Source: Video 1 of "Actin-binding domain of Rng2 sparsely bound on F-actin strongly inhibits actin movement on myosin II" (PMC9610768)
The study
The authors use purified proteins to test whether Rng2CHD, the 181-residue calponin-homology actin-binding domain of the fission yeast IQGAP protein Rng2, affects the interaction between actin filaments and myosin II. They use in vitro motility assays, in which a glass surface is coated with myosin motors and fluorescent actin filaments are watched on it in the presence of ATP.

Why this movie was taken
It is part of the motility assays comparing different myosins. The surface is nitrocellulose-coated glass carrying full-length myosin II from the amoeba Dictyostelium discoideum (unlabelled, not visible). The bright filaments are rabbit skeletal muscle actin labelled with rhodamine phalloidin, seen by fluorescence microscopy. Rng2CHD is not labelled. Three separate fields are shown side by side: no Rng2CHD (left), 200 nM Rng2CHD (middle) and 1 µM Rng2CHD (right), all with 1 mM ATP. Playback is stated to be real time (1×); no clock is printed. Scale bars 10 µm.

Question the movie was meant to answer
Does Rng2CHD change how actin filaments behave on a Dictyostelium myosin II surface, and does any effect depend on its concentration?

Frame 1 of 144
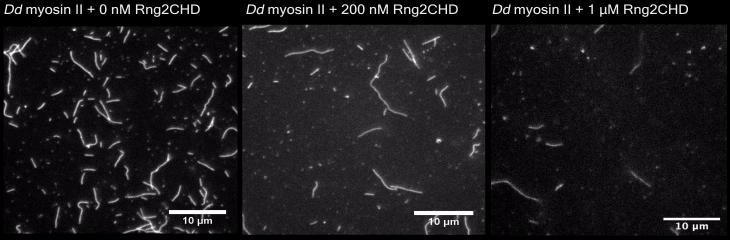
Dictyostelium myosin II, fixed to the glass and unseen here, works as a carpet of motors beneath rhodamine-phalloidin actin. In such assays, each head binds actin, swings as it releases phosphate and ADP, and detaches when it binds fresh ATP. Since the motors walk toward barbed ends but cannot travel, the filaments should glide with their pointed ends leading. Phalloidin stabilises the actin, so any shortening would more likely reflect breakage than depolymerisation. The experiment asks whether Rng2CHD, bound along actin, alters this cycle: it could slow gliding, lock filaments onto the heads or weaken their attachment.

At the start, the myosin surface without Rng2CHD carries many short filaments, mostly a few micrometres long, some bent or crossing. Their sharp outlines suggest that they lie close to the surface, probably held by several heads. At 200 nM, filaments are sparser but include some long, curved ones; at 1 µM only a few remain in view, some faint or blurred, perhaps because parts sit above the focal plane. This could mean that Rng2CHD reduces actin's retention by myosin, but these are separate fields, and loading or local density could differ. One frame cannot show gliding, so motor activity is still untested.

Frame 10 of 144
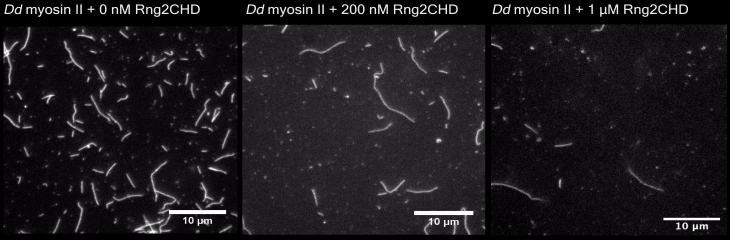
The hidden Dictyostelium myosins are cycling in all three fields, and actin now glides on them even at 1 µM Rng2CHD. Without Rng2CHD, filaments slide lengthwise in many directions, which rules out bulk flow and fits motors following each filament's own polarity. At 200 nM, the long curved filament threads along its own contour, its rear following the path of its front, as expected when many heads hold and push it. At 1 µM, a short filament and the long one at the field's edge also advance. Many filaments travel about 1 to 2.5 µm without Rng2CHD or at 200 nM, while the few at 1 µM cover nearer 1 µM-range distances of 0.6 to 1.5 µm. Rng2CHD has not arrested these motors, though so few filaments over so short a time cannot settle a speed comparison.

At 1 µM, one filament fades in and out before being lost from view, while another shows more of its length in focus. Parts of them probably swing free of the surface, consistent with loose attachment, but sparse motors could do the same.

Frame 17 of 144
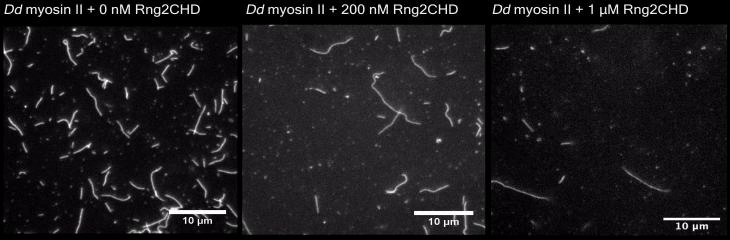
The myosin carpet keeps driving actin in all three fields, with some filaments now bending as motors push against local resistance. Without Rng2CHD, a long bent filament feeds along its own contour, its front turning as it goes, while another slides about 1 µm and crosses its neighbour without stopping. A short filament briefly buckles and then relaxes into an arc, probably because its front was held while heads behind kept pushing.

At 200 nM, a filament similarly passes across the long one. One smooth filament becomes kinked, and a crossing pair gives way to a tight S shape. This could mean that Rng2CHD lets some heads hold longer, but buckling without it shows that ordinary uneven traction is enough.

At 1 µM, the edge filament advances about 1 to 1.5 µm. The other long filament changes from curved to straight, with sideways movement that supports loose attachment along part of its length. Rng2CHD still produces no arrest, and its effect on speed remains unclear.

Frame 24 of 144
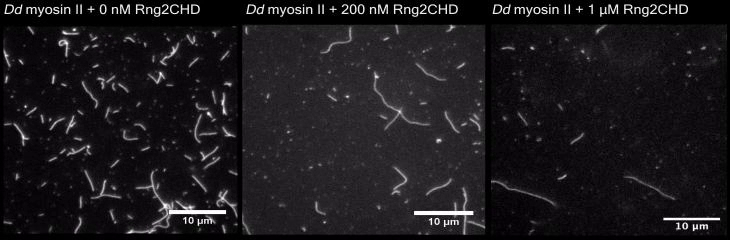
Myosin heads keep turning over in all three fields, and at 200 nM Rng2CHD several filaments shed the bends they had gained. The long filament's hooked rear straightens as its other end advances about 1.5 µm. The S-shaped filament opens into a simple bend, and the kinked one straightens. Those bends were therefore passing, which weakens my suggestion that Rng2CHD lets some heads hold longer.

Without Rng2CHD, a filament winds into its own loop: its free tail shortens by about 2 µm while the loop widens. Its front is probably caught, perhaps on an inactive head, while heads behind keep feeding actin forward. Nearby, a tangle resolves into separate short filaments, either sliding apart or breaking under opposing pulls.

At 1 µM, a short filament turns and travels about 2 µm, and both long ones advance roughly 1 µm. A faint filament appears briefly and vanishes, probably approaching the surface without being captured. Movement overlaps among the fields, so no clear dose-dependent slowing is visible.

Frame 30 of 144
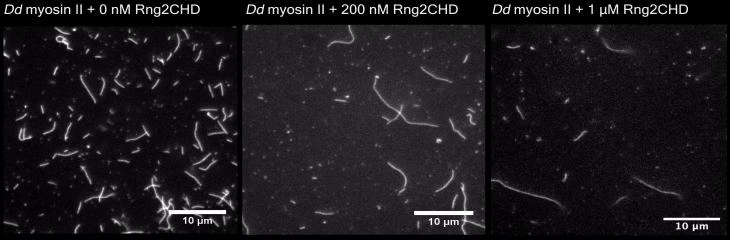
The myosins keep propelling actin in all three fields, and the 1 µM field now gives the clearest view of loosely held filaments. There, a long filament enters from the field's edge as a sharp stretch near the surface, with a far portion that swings and blurs, as if heads grip only part of it. The inner long filament advances about 1 µm while its front flickers in focus. A faint filament fades and reappears nearby, suggesting brief or partial tethering. Sparse heads remain an alternative to weakened binding by Rng2CHD.

Without Rng2CHD, a hooked filament straightens as it slides about 2 µm into a neighbour. A bright vertical filament resolves into two, probably overlapping filaments moving apart. A corner that looked like one sharply bent filament opens as its upright and level arms slide apart; these were separate filaments before they crossed, so nothing has broken.

At 200 nM, the long filament's front advances about 1.5 µm while its rear barely moves and its curves flatten, so heads ahead are probably pulling slack from a held rear. Gliding persists at every dose.

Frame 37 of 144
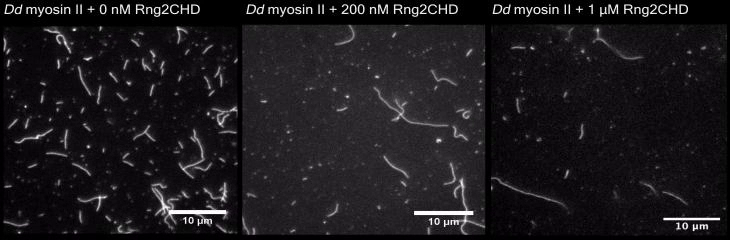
Uneven traction from the myosin carpet is now bending, and in one case probably breaking, the actin it propels. At 1 µM Rng2CHD, the inner long filament, continuous until late in the interval, parts into two pieces. The rear piece bends off the original line while the front one keeps advancing, which fits severing between a held rear and a pulled front better than a mid-section merely lifting out of focus. Rng2CHD need not be the cause.

At 200 nM, a nearly straight filament buckles into waves and then a kink, a neighbour folds into an S, and a small one curls into a ring. Their fronts have probably snagged while heads behind keep pushing. The long filament's rear now advances about 1.5 µm, roughly matching its front, so its earlier hold was temporary. The filament crossing it now shows its far end beyond the crossing, bent and partly blurred.

Without Rng2CHD, filaments still slide into and across neighbours, and a few bend. Snagging may be commoner at 200 nM, but too few filaments are visible to tell, and gliding continues at every dose.

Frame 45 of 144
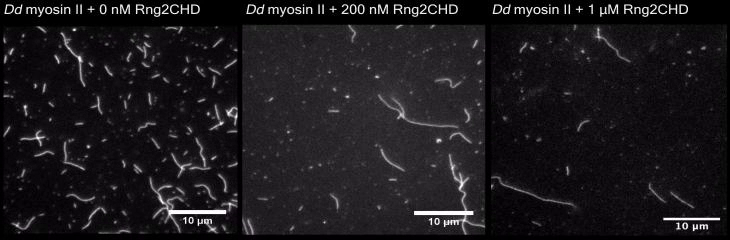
Motors and snags keep reshaping actin, and at 1 µM Rng2CHD the filament that parted now looks truly severed. Its pieces lie almost in line at first, then diverge with both in focus; the rear one swings to a steeper angle while the front one glides on by roughly 1 µm. The edge filament advances about 1.5 µm and its blurred front sharpens, probably as more heads capture it. A short filament vanishes abruptly, which suggests detachment, though sparse motors could also explain this.

At 200 nM, the small ring opens into an arc and the folded neighbour relaxes into an arch, so those snags released. The long filament's front gains about 2 µm, while a filament near the field's edge crumples into tight waves.

Without Rng2CHD, a corner formed by two filaments meeting end to side comes apart; its upright member slides about 1.5 µm, then buckles as its leading end meets another filament. Crumpling therefore does not require Rng2CHD, whereas this parting was only a lost contact and says nothing about breakage. Motors remain active at both doses.

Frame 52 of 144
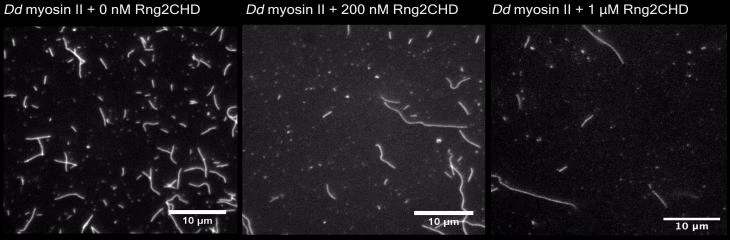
Dictyostelium myosin keeps pushing actin, but at 1 µM Rng2CHD part of a filament now loses its grip on the motors. The front piece of the severed filament starts sharp, curls and blurs, then fades to a faint smear as it lifts away. The rear piece stays near the surface. Severing may have left the front piece too few heads to hold it, whether because Rng2CHD weakens binding or motors are sparse. The edge filament barely advances, a pause after its earlier gliding, while two short filaments still turn and slide.

Without Rng2CHD, a filament blocked at a crossing first crumples, then straightens and pushes across its neighbour, so its traction overcame the obstacle. A nearby forked group separates as its filaments slide apart.

At 200 nM, the long filament's front gains about 1 to 1.5 µm, and a smooth filament develops a kink. One pause is too little to show dose-dependent slowing.

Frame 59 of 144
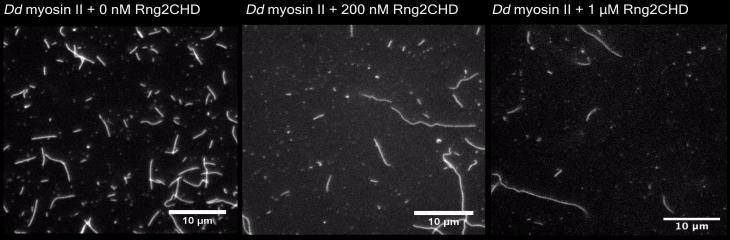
Attachment of actin to the myosin carpet is being both gained and lost at 1 µM Rng2CHD, while gliding goes on in all three fields. The severed filament's front piece briefly sharpens, then blurs away. Its rear piece curves and shows less of its length, probably because part has lifted. Elsewhere a diffuse smear settles into a sharp short arc, as if a filament from solution had just been captured. The edge filament resumes, advancing about 2 µm, so its pause was not a lasting arrest.

At 200 nM, the filament that had been crossing the long one frees itself: its bent front has turned along the long filament's rear, and it now slides out past that end by several micrometres as the long one advances about 1.5 µm the opposite way. Part of it was probably lifted and blurred until now. The kinked filament straightens, so that snag released.

Without Rng2CHD, crowded filaments push across one another into a temporary mesh, with bends forming and relaxing. Typical gliding over the movie so far is about 0.2 µm per frame without Rng2CHD, slightly less at 200 nM and about 0.13 µm at 1 µM, so slowing at the higher dose is now suggested, though from few filaments.

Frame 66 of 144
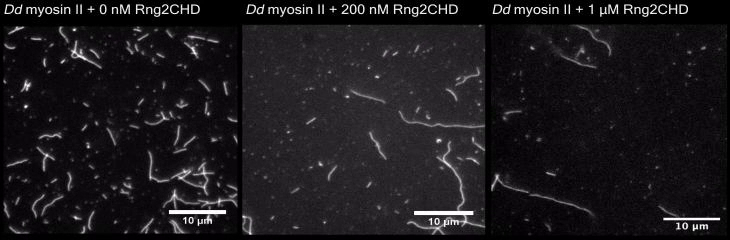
Myosin traction is now pulling apart filaments that had met, and at 1 µM Rng2CHD probably breaking one. There, a long filament's front advances about 1.5 µm while its rear lies against a short filament that has slid in from the field's edge, making a sharp hook where they meet. At the end of the interval a gap opens between front and rear. Severing under tension fits, perhaps with the crossing filament helping to hold the rear, although the gap is too recent to exclude local defocus. The newly captured arc shows several more micrometres of sharp length, so more heads are probably drawing it onto the surface. Meanwhile, the long filament beside it swings sideways, so attachment stays partial, and a short filament elsewhere blurs and vanishes.

At 200 nM, the former crossing filament and the long one draw well apart, each moving about 1.5 to 2 µm in opposite directions, as filaments of opposite polarity should when they meet on the same motors. A nearby straight filament buckles.

Without Rng2CHD, the mesh keeps rearranging and a short filament curls against its neighbour, then relaxes. Gliding persists at every dose.

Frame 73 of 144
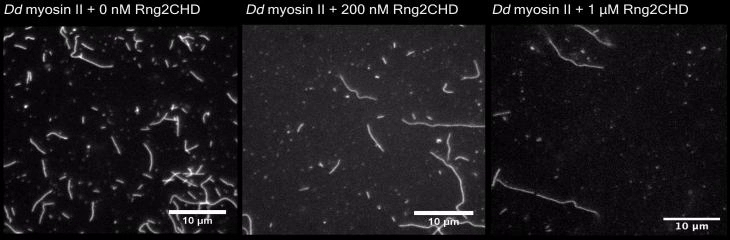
Dictyostelium motors keep moving actin in all three fields, but at 1 µM Rng2CHD several filaments lose their hold. One short filament vanishes abruptly, another fades near the field's edge, and a long one blurs at its front, while its captured neighbour shows more sharp length and advances about 1.5 µm. The gap in the other long filament travels roughly 1 µm along with both pieces. That argues against a local loss of focus and favours a break, with same-polarity fragments following one path. The front piece now buckles near its leading end, so it has probably snagged.

At 200 nM, a straight filament turns wavy while advancing about 2 µm, another straightens, and two overlapping filaments diverge into a fork.

Without Rng2CHD, an L made by touching filaments opens at its corner: its upright member slides about 1 µm away, and a short one stays behind. Another filament advances nearly 2 µm into a neighbour. Release from the surface looks more frequent at 1 µM, but arrest is still absent.

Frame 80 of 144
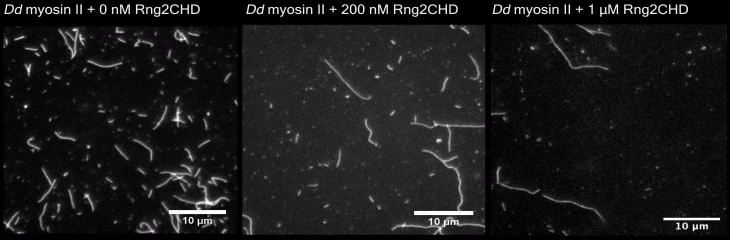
Myosin heads keep sliding actin in all three fields, and at 1 µM Rng2CHD the broken filament's two pieces continue along the same path. The gap between them moves roughly 1 µm and widens slightly, strengthening the case for severing. The front piece's buckle smooths out as its tip advances, so that snag released. The other long filament advances about 1 µm while its rear swings straight, leaving a sharp corner, probably where heads hold one side more firmly.

At 200 nM, a wavy filament abruptly shows about 2 µm more length at one end, probably as a lifted part settles, then creeps about 1 µm that way. A hooked filament straightens while another buckles into an S.

Without Rng2CHD, a V-shaped pair slides apart, an upright filament pushes across its neighbour, and a curved one glides about 2 µm. Gliding filaments typically cover about 0.2 µm per frame in the control and at 200 nM but little more than 0.1 µm at 1 µM, continuing the slower pace of that field; with so few filaments there, motor density could still be the reason.

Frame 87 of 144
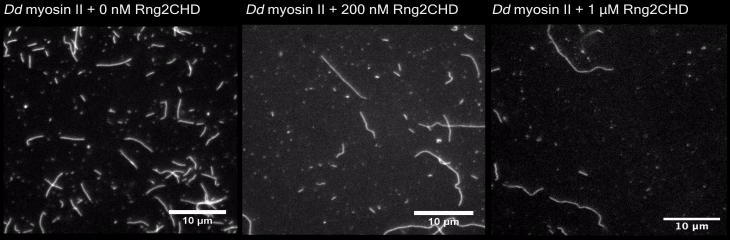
Myosin traction still moves actin in all three fields, but at 1 µM Rng2CHD its grip looks patchy. In the severed pair, the front piece advances about 1.5 µm, while the rear piece's tip gains only about half that and its body gathers into waves. The widening gap fits two independent filaments, the rear one probably impeded at its front. The long filament nearby suddenly swings from straight to curved behind its corner, so that stretch is loosely held. A short filament appears sharply and stays, but mostly rotates in place, as if caught by very few heads.

At 200 nM, an upright filament pushes about 2 µm across the long horizontal one, and another filament slides about 1 µm along its own bend while two short ones kink.

Without Rng2CHD, two filaments slide head-on and overlap, as oppositely polarised filaments can. A curved one glides nearly 2 µm, and another hooks at its leading end. Motors remain active at every dose, with no clear arrest.

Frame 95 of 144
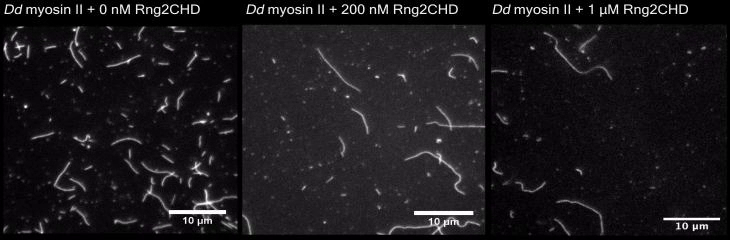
Dictyostelium myosins keep gliding, folding and recapturing actin at every dose. At 1 µM Rng2CHD, the severed rear piece no longer follows its partner: its tip swings away while its tail draws up behind, bunching the body. The front piece keeps advancing, so these motors act on two independent filaments. Near the long upper filament, whose front turns sharply, a filament lying along the field's edge has come apart at its bend. Its loose half blurs to a smear and within a few frames settles again as a sharp, hooked filament. This is recapture of actin already on the surface rather than a landing from solution, and it shows that Rng2CHD leaves heads able to regain a filament.

At 200 nM, the upright filament slides almost clear of the one it was crossing, and two long filaments advance about 1.5 µm each. One near the field's edge hooks tightly.

Without Rng2CHD, a straight filament seems to fold into a narrow hairpin, then leaves two pieces. It may have snapped, but its unevenly bright start also fits two overlapping filaments sliding apart. Another crumples against a spot, probably snagged, while a curved one glides about 2 µm. Filaments at 1 µM again cover about half the control's distance.

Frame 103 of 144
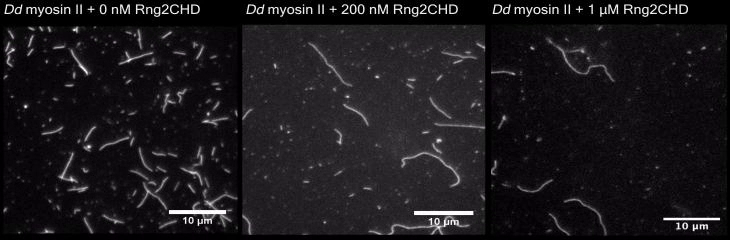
Myosin traction is now undoing several bends and crossings, while at 1 µM Rng2CHD some actin remains poorly held. There, the bunched rear piece of the severed filament first shows as a tight loop, then opens into a smooth arc, so whatever blocked it has probably released. Behind it, a faint filament appears near the field's edge, only partly in focus. The front piece's trailing end advances about 1.5 µm and its corner rounds. A short filament persists for several frames, then vanishes, probably detaching. The resettled hooked filament fades in part and swings against its long neighbour, so its recapture is not secure.

At 200 nM, the upright filament clears the one it was crossing, two others glide about 1 to 1.5 µm, and the hook near the field's edge straightens.

Without Rng2CHD, the dense mesh disperses as overlapping filaments slide apart, and the curved filament glides another 2 µm. A nearby filament crumples into an S. Motors stay active at every dose; weaker attachment at 1 µM remains plausible, but sparse motors could also explain it.

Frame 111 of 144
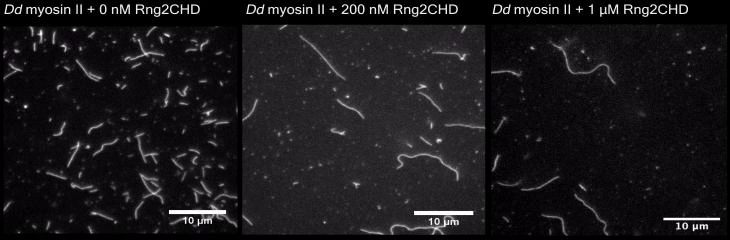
Uneven traction from the myosin carpet keeps separating some actin filaments while buckling others. Without Rng2CHD, an unusually bright filament splays into two near-parallel tips, showing that it was two overlapping filaments now sliding or peeling apart. Nearby, a smooth filament gains waves that sharpen near its advancing end, probably because that end is impeded while heads behind keep pushing.

At 200 nM, the long straight filament glides about 1.5 to 2 µm along its axis and a neighbour follows at roughly 1 µm. The arched filament sharpens into corners and a small curled one bunches up, so traction there is also uneven.

At 1 µM, the hooked filament beside the long upper one blurs and largely fades, so its recapture was only partial or brief. The arched front piece of the severed filament swings straighter. Near its trailing end a diffuse smear settles into a sharp short filament, so this is a landing rather than a broken end. The faint filament behind the other severed piece shows more of its length and nears its tail. Another long filament advances about 1 µm. Loose attachment still coexists with active motors.

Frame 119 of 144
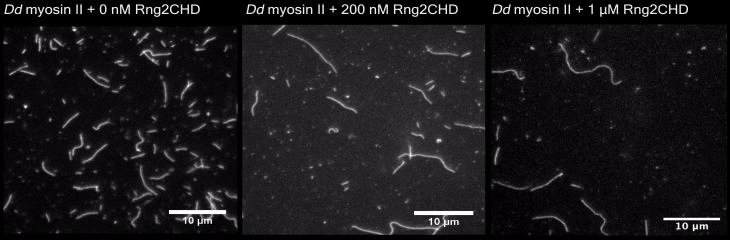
Blocked actin keeps crumpling under motor push while freer filaments slide past one another. Without Rng2CHD, an upright filament's rear advances about 2 µm while its front gains less, folding it into a tight S. Its corner pieces come away, so they were probably separate filaments. A kinked filament straightens as it glides about 2 µm. The splayed pair moves in one direction, the longer member slightly faster, supporting two overlapping filaments.

At 200 nM, the long straight filament and its neighbour advance about 1.5 to 2 µm. Above the arched filament a smear settles into a short stub that lengthens across it, so a filament is being captured from solution here too. The arch's hooked end now looks cut off at its corner, by breakage or because the bend has lifted out of focus.

At 1 µM, the long upper filament advances about 1 µm, and the edge filament's tip becomes wavy, probably snagged. A blurred smear hovers and vanishes uncaptured, while a short sharp filament comes into view near the lower edge. The filament entering behind the severed rear piece now reaches its tail, so the two look like one. Loose attachment persists alongside active gliding, with no arrest.

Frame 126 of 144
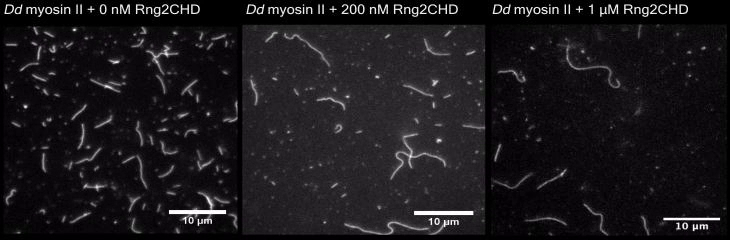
Filaments driven by the myosin carpet are releasing some snags and forming others, while at 1 µM Rng2CHD two filaments that had met end to end separate. The long lower filament looks continuous at first, but one half is the severed rear piece and the other a filament that had slid up behind it from the field's edge. The newcomer's front blurs, swings away and settles again while the rear piece slides about 1 µm, so this is a lost contact rather than breakage. The long upper filament's front curls into a hook, probably blocked while heads behind keep pushing, and a smear nearby hovers uncaptured.

Without Rng2CHD, the tight S unfolds as its upper end gains about 1 µm. Elsewhere, two filaments slide until their ends touch and look like one bent filament, another reminder that corners can be contacts.

At 200 nM, the long straight filament gathers a hook at its front. The arched filament's bend returns to focus and joins its apparently cut end, so it had lifted, not broken. The filament captured across it keeps lengthening on both sides of the crossing. Motors remain active at every dose.

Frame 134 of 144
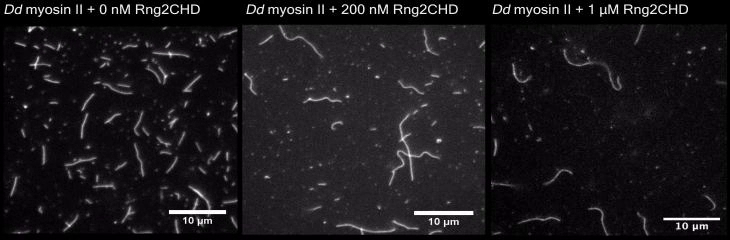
The myosin carpet continues to move and deform actin in all three fields, and at 1 µM Rng2CHD it both gains and loses filaments. There, a faint smear near the lower corner sharpens into a short filament that stays and bends, so capture still occurs. The severed rear piece glides about 1 µm into an S, while the filament that had met it swings toward the field's edge and loses several micrometres of sharp length, probably by lifting. The hook on the long upper filament narrows, still apparently impeded.

At 200 nM, the filament captured across the arch is drawn onto the surface: its lower end moves down about 1.5 µm, while its blurred upper part settles into several more micrometres of sharp length. One filament landing progressively explains both, since the arch's own loop stays in place beside it. A nearly straight neighbour suddenly turns wavy.

Without Rng2CHD, a long upright filament glides about 2 µm, losing contact with the short one it touched, while an L-shaped filament crumples and resolves into separate pieces. Motors remain active at both doses, but filaments at 1 µM now cover less than half the control's distance.

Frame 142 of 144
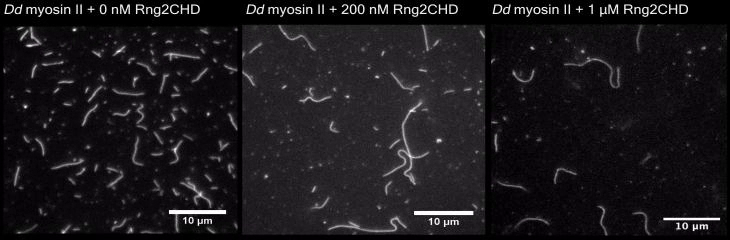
Dictyostelium myosins are still pushing actin at every dose as the movie nears its end. Without Rng2CHD, a bent upright filament straightens, then crumples at one end into tight zigzags, while the filament below kinks and settles into an L. Two short filaments slide until they touch and resemble one forked filament. Uneven traction alone therefore produces these shapes.

At 200 nM, the captured upright filament's lower end folds into a narrow S, probably blocked while heads behind keep feeding it. The arched filament threads through the crossing, its free side arm drawing in by about 2 µm, and its opposite end kinks and then parts as a short separate piece, probably breakage. The long filament near the lower edge buckles into a steep wave.

At 1 µM, the rear of the long upper filament blurs, swings and then sharpens along a new arch, while its front hook persists. The newly captured short filament leaves view near the field's edge, by lifting or sliding out, so its capture was brief. A smear hovers elsewhere.

Neither dose has arrested gliding on this myosin. Filaments at 1 µM nevertheless move at roughly half the control's pace and look more loosely held; sparse motors could contribute to both.

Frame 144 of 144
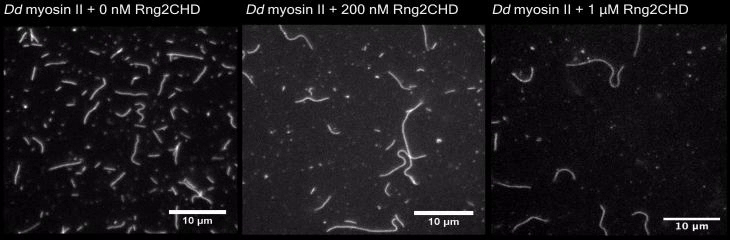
Dictyostelium myosins are still sliding actin in all three fields, and this last, very short interval mostly shows contacts ending and bends relaxing. Without Rng2CHD, two corner-shaped groups each resolve into separate short filaments, probably touching filaments sliding apart, while the zigzag filament stays crumpled, presumably still blocked.

At 200 nM, the lower arm of the arched filament extends by roughly 0.5 µm as its side arm shortens by about the same amount. One filament threading through the crossing explains both, and its loop stays in place as the body feeds around it.

At 1 µM, the long upper filament's hook begins to flare open, a sharp corner rounds into an arch, and a filament near the lower edge swings straighter and shows more sharp length. The upper-edge filament advances by roughly 0.5 µm. These loosely held filaments thus remain on active motors: neither dose causes arrest, and the effect at 1 µM is a slower glide rather than a stop.

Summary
Dictyostelium myosin II heads fixed to the glass bind actin, swing and release with ATP, so filaments slide lengthwise, and each direction reflects filament polarity. By frame 10, actin was gliding in all three fields. A typical filament covered about 1.6 µm in 8 frames without Rng2CHD, 1.5 µm at 200 nM and 0.8 to 1 µm at 1 µM; without a clock I can only give times as frames. Uneven traction kept bending filaments, and most snags released.

Without Rng2CHD, many short filaments crossed, overlapped and crumpled throughout. At 200 nM, sparser and often longer filaments also glided and buckled (frames 37 and 142). One crossed a long filament from about frame 14, turned along its rear and left in the opposite direction (frames 59 to 66); another was captured from solution and drawn onto the surface (frames 113 to 134).

At 1 µM, few filaments were held, and parts swung, blurred or vanished (frames 30, 52 and 73). Others were captured from solution, some only briefly (frames 59, 111 and 134). Two filaments probably broke (frames 36 to 45 and 66 to 80), yet pieces kept moving. Gliding continued until frame 144.

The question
Neither dose arrests actin on this myosin: filaments still advance at 200 nM (frames 111 to 119) and at 1 µM (frames 73 to 80 and 134 to 144). The effect does differ with dose. Gliding at 200 nM is close to the control, whereas at 1 µM it is about 40 to 50% slower, at all filament lengths compared and most clearly after frame 73. Filaments also look sparser and less firmly attached at 1 µM, with swinging or fading at frames 30, 52, 103 and 134.

However, each dose is one separate field, and only about 30 moving tracks could be followed at 1 µM. Lower motor density can also slow filaments in such assays (PMC7948409), so the cause is not proven. In the companion movie with skeletal muscle HMM, typical filaments at 50 and 200 nM move less than 0.1 µm in 8 frames yet stay attached, so Dictyostelium myosin looks far less sensitive.

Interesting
1. At 1 µM, filaments begin about as short as in the control, but the share longer than 4 µm rises from about 12% in the first 20 frames to about 60% after frame 100; the control stays near 20%. Short filaments, with few heads each, may be lost preferentially if binding is weakened. Alternatively, a few long filaments simply entered or settled into focus. Confidence is low. Mixing sized filaments and measuring dwell time against length, at equal motor density, would test this.

2. At 1 µM, filaments exchange with solution: the number held, excluding fixed spots, stays low but rises slightly, from about 6 per frame early to 8 or 9 at the end. This suggests weak, reversible capture rather than steady loss. I am fairly sure exchange occurs, but not that Rng2CHD causes it. Counting landings and releases over a Rng2CHD series, with and without methylcellulose, would help.

3. Loosely held filaments still seem to break at 1 µM (frames 36 to 45 and 66 to 80), and one end probably broke off at 200 nM (frames 136 to 137). Myosin forces fragment actin without any Rng2CHD in other motility assays (PMC7948409), so breakage is likely but a role for Rng2CHD is speculative. Several apparent breaks, in the control and at 1 µM (frames 119 to 126), were filaments that had only touched. Two-colour actin would separate the cases, and bending fluctuations without motors would measure stiffness.

